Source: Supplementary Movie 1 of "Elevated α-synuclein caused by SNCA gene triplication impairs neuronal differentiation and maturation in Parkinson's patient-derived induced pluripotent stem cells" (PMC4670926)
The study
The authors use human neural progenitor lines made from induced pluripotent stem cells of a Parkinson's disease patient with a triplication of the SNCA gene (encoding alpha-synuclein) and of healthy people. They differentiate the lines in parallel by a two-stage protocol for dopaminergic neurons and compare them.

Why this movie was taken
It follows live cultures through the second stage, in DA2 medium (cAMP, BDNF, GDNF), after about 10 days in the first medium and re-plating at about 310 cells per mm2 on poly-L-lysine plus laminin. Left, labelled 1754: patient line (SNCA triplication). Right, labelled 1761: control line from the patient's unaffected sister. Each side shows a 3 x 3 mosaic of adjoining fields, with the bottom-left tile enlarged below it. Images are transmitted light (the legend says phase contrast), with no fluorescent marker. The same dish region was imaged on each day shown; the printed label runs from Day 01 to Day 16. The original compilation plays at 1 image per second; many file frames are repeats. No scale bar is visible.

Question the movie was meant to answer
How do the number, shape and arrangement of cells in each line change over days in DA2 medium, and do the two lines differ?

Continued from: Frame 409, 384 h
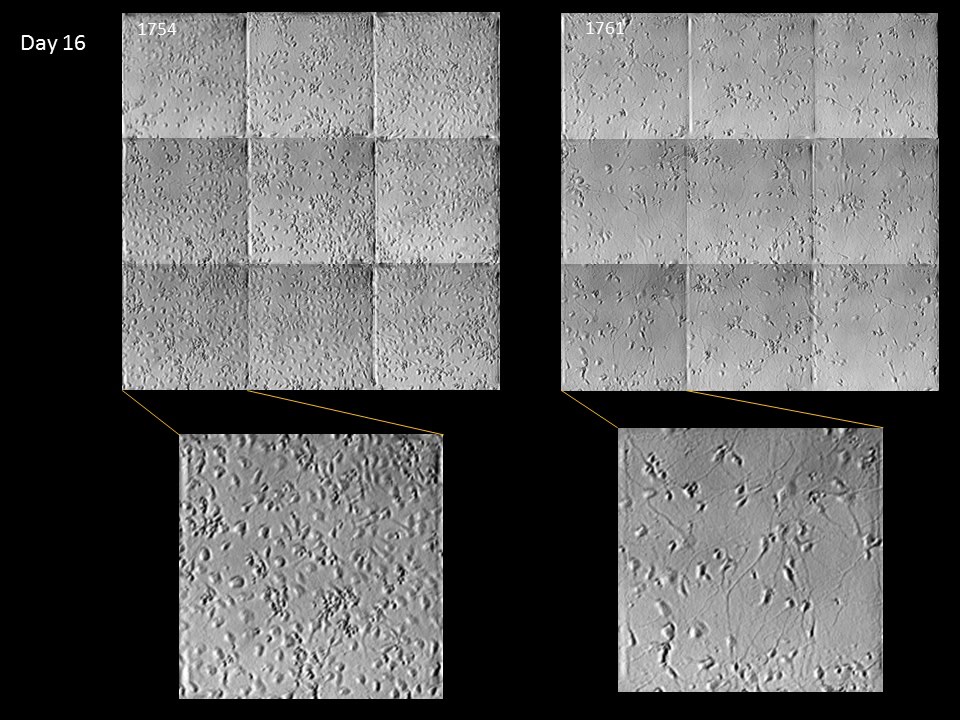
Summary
Re-plated progenitors grip laminin, move, hold one another by adhesion and extend processes. DA2 medium should push them to leave the cell cycle and mature into neurons, while any that keep cycling add cells. On Day 01 (24 h) both lines were dispersed at similar density, many cells still compact. From Day 02 to Day 04 (54–157 h) both extended processes and formed chains and small groups, many of which came apart within days, and numbers stayed level. Between Day 06 and Day 08 (191–227 h) the patient line pulled ahead, reaching about one and a half times the control density, with its bare gaps largely closed. On Day 11 (269 h) some patient cells still had long, fine processes. By Day 13 (303 h) cells had filled open substrate in the enlarged field, probably by moving in, since the mosaic total did not rise. By Day 16 (384 h) patient cells were about twice their starting number, mostly plump or short, with tight knots and few visible processes, whereas control cells stayed sparse, in small groups linked by long, branching processes. Persistent division in the patient line probably explains the density gap.

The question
The movie answers partly. The lines do differ: they start alike at 24 h, and the patient line is denser from Day 08 (196–227 h) in every tile. At 384 h patient cells are crowded and compact with few visible processes, while control cells keep a low density and an extensive process network. Arrangement does not separate the lines, since both form and lose chains and knots. Survival alone cannot double the patient line, so division or movement into the region must add cells, but the movie cannot show division directly, nor whether the cells are neurons, because it has no markers and at most one image per day. Crowding may also hide processes. One line per genotype cannot assign the difference to SNCA dosage.

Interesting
Patient cells started outgrowth but did not keep a visible network. Elongated cells with processes formed a strand by 124 h, and long processes persisted at 269 h, yet few show at 384 h. Neurites may retract, neurons may die, or cycling cells may overgrow them. In other work, neurons with an SNCA duplication grew shorter, thinner neurites (PMC8836605). I am moderately sure of the visible decline, unsure of its cause. Sparse labelling with a neuronal reporter and hourly imaging would test this.

The patient line's growth is unexpected if SNCA dosage drives it, because SNCA-triplication progenitors elsewhere had fewer cells in S phase (PMC4229205). Failure to leave the cycle, or a difference between the lines unrelated to SNCA, could explain it. I am sure of the gap, unsure of the cause. Tight knots, small by 196–227 h and prominent by 343–384 h, could be dividing clones, adhesive aggregates or dying cells. SNCA knockdown in this line, with EdU, Ki-67 and cleaved caspase-3, would separate these.

Control density changes little from 24 to 384 h, staying within about a tenth of its start, while groups repeatedly dissolve. Most cells may have left the cycle but stayed motile, or division may balance death. I am sure of the regrouping and fairly sure of constant number. Nuclear tracking with a cell-cycle reporter and a death dye would test it.

